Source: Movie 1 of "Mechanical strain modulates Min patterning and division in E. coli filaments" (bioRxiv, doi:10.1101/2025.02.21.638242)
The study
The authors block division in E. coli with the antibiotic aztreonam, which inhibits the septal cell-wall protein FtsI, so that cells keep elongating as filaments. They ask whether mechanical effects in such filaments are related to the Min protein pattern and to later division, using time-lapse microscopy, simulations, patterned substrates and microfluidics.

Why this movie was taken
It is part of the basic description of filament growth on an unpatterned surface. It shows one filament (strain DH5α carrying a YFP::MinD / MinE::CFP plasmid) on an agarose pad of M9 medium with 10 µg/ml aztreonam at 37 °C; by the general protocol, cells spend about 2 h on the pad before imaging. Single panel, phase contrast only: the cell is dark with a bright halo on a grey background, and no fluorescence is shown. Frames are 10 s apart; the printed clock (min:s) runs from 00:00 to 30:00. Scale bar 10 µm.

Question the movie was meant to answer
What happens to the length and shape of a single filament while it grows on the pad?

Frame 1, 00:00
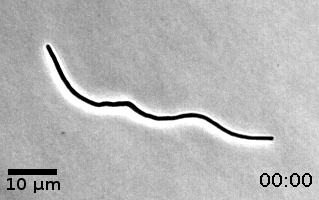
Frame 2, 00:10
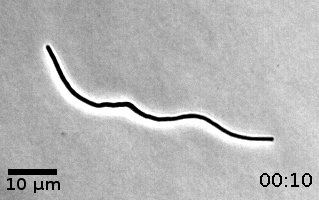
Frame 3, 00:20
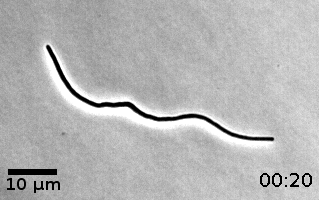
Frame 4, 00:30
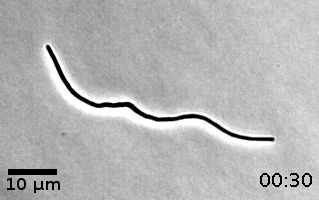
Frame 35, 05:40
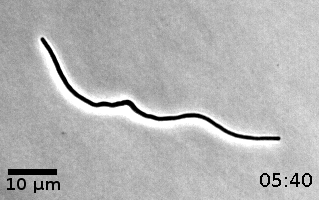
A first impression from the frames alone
The cell exports new length at a fixed rate, as if only a constant length of filament near each pole can slide freely. Seen: the poles' combined speed stays near 0.5 µm/min from the first minutes to the end, while contour grows from about 54 to 79 µm. If side-wall growth is roughly uniform, total wall addition must have risen by nearly half, so the exported share falls from about four fifths to about half. Inference: dividing pole speed by the specific growth rate (about 0.012-0.013 per min) gives an 'exporting' length of roughly 40 µm in total that does not grow with the cell. That is what a force-limited system predicts: drag accumulates inward from each free end until compression reaches the level at which the middle yields, and everything further inside goes into folding. It is notable that the limit already applies in the first minutes, before a hairpin exists, and does not visibly drop as the fold deepens, although a deepening elastic hairpin should soften. A post-buckling fold that acts as a near-constant-force sink would give one cell an internal measure of its drag against the agarose.

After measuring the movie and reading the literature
A folding cell's ends slow, then recover
In the one long E. coli cell filmed on a flat pad, a growing share of new length went into a central fold, and the advance of the cell's two ends was not fixed: it slowed by about a third while the fold formed and then picked up again.

What could not be tested comes first: nothing here measures force or marks the wall, the dip described below rests on one cell, and one test meant to tie it to the fold was inconclusive.

An aztreonam-treated E. coli filament on agarose lengthens but reveals only part of that growth at its ends. Tracked through all 181 frames, this one cell grows from 54.5 to about 79 µm while its poles together advance 15.0 µm. Fixed gates show the arms sliding along an unmoving track, with almost all remaining growth entering one central fold. The exported share falls from 0.90 to about 0.5, as the first reader said.

The fixed speed is not there. Summed pole speed is 0.545 µm/min before 13 min, 0.410 from 16 to 25 min and 0.537 after 26 min, with both poles taking part. The supposed constant exporting length runs from 51 to 32 µm and in the first ten minutes is close to the whole cell. So no strong limit is seen before the fold, and speed does drop as the fold deepens. A softening hairpin would do this. The fold's tip does rise fastest when the poles are slowest (r=-0.75), yet shifted copies of such smooth traces correlate as strongly. Patchy adhesion or a change in the pad also remains possible: background drift slows near the same time, and a smaller dip at 5-10 min precedes the deep fold.

Five other real filaments were measured. In the chamber, 2 of 2 short near-straight cells export over 90% of growth and speed up as they lengthen; 2 of 2 bent cells do not. In 1 of 1 spiral groove, an unfolded filament's growth, and so its pole advance, rises from 0.13 to 0.45 µm/min, though only up to 37 µm, short of the proposed 40 µm limit. The bent chamber cells export the equivalent of about 9 and 14 µm, against 32-51 µm on the pad, so no common length emerges. Their steady speeds are the part of the original idea that survives.

The paper gives the cause, compression in the middle relieved by buckling, but none of the figures viewed plots pole advance. Its simulated filament shows a pole-speed plateau. The nearest paper opened describes friction-driven compression and local buckling in Bacillus chains on agarose; the drag scaling is published for chains in a liquid crystal.

This is an ordinary case of a known mechanism. What is left as new is the measured division of growth between ends and fold, and one unexplained dip.

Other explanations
1. Constant-force sink with a fixed exporting length. For: the 30-min mean hides the changes; the two bent chamber cells have near-constant pole speed. Against: exporting length 32-51 µm within the main cell, both poles dip and recover. 0.1 for Movie 1; not excluded for the chamber cells.
2. Patchy adhesion or stick-slip of arms, or a slow change of the pad. For: E. coli adhesion is uneven (PMC5856753); background drift also slows after about frame 100, near the dip; an earlier small dip at 5-10 min (0.51) comes before any deep fold. Against: both poles slow together (r=0.64 over 10 windows), which separate adhesion patches need not do. 0.3 as main cause.
3. Growth fluctuation or polar-zone growth. For: measured specific rate wanders 0.010-0.014/min and is low at 5-10 min, with the small early dip; no wall marker. Against: the main dip occurs when measured total growth is high; the central gate doubles in length. Polar-only growth 0.05; fluctuation as main cause 0.15.
4. Artefact. Drift, three thresholds and arm width (0.71-0.74 µm) checked. Pole speed does not depend on the fold tracing; growth rate and exported share late in the movie do. 0.05.

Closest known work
Nearest: PMC6533293 (opened), Bacillus subtilis chains on agarose. Outward axial velocity plus friction makes stress build from tip to centre, and the chain buckles locally above 138 +/- 26 µm; growth rate barely changes that length, agarose concentration does. Same mechanism and setting. Left as new: the measured split of growth between poles and fold after buckling in one undivided E. coli cell, and the speed dip; no such plot was in the passages read.
PMC13506060 (opened): chains in a liquid crystal; drag compression grows with length squared and critical length falls as the inverse square root of the drag-growth number, which already contains the proposed scaling; differs in medium and concerns onset.
PMC11178357 (opened): gliding cyanobacteria whose buckling length measures propulsion and friction; already a filament as force gauge, but not a growing one.
PMC5856753 (opened): uneven polar adhesion in E. coli, favours buckling; supports rival 2.
PMC6510852 (not opened; title and opening): post-buckling theory of a growing rod.

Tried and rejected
Constant-speed fit rejected by slow residuals. First midline cut across the closed fold; retraced. First Movie 4 skeleton broke on the fluorescent overlay; replaced by angular span. First Movie 2 tracking failed after buckling; only the left pole used because a legend hid the right. Fold uptake against export (r=-0.66) dropped as evidence because one is computed from the other; replaced by apex rise, which is independent but does not clearly beat shifted traces. Leg separation unreadable before about 20 min. Material marks on the arms: none readable, core saturated black. My earlier wording that export limits differ 'fourfold, 10 to 50 µm' mixed in whole-cell exporters and is corrected here. Movie 5 pillars move by under 1 px, mostly cancelling between poles.

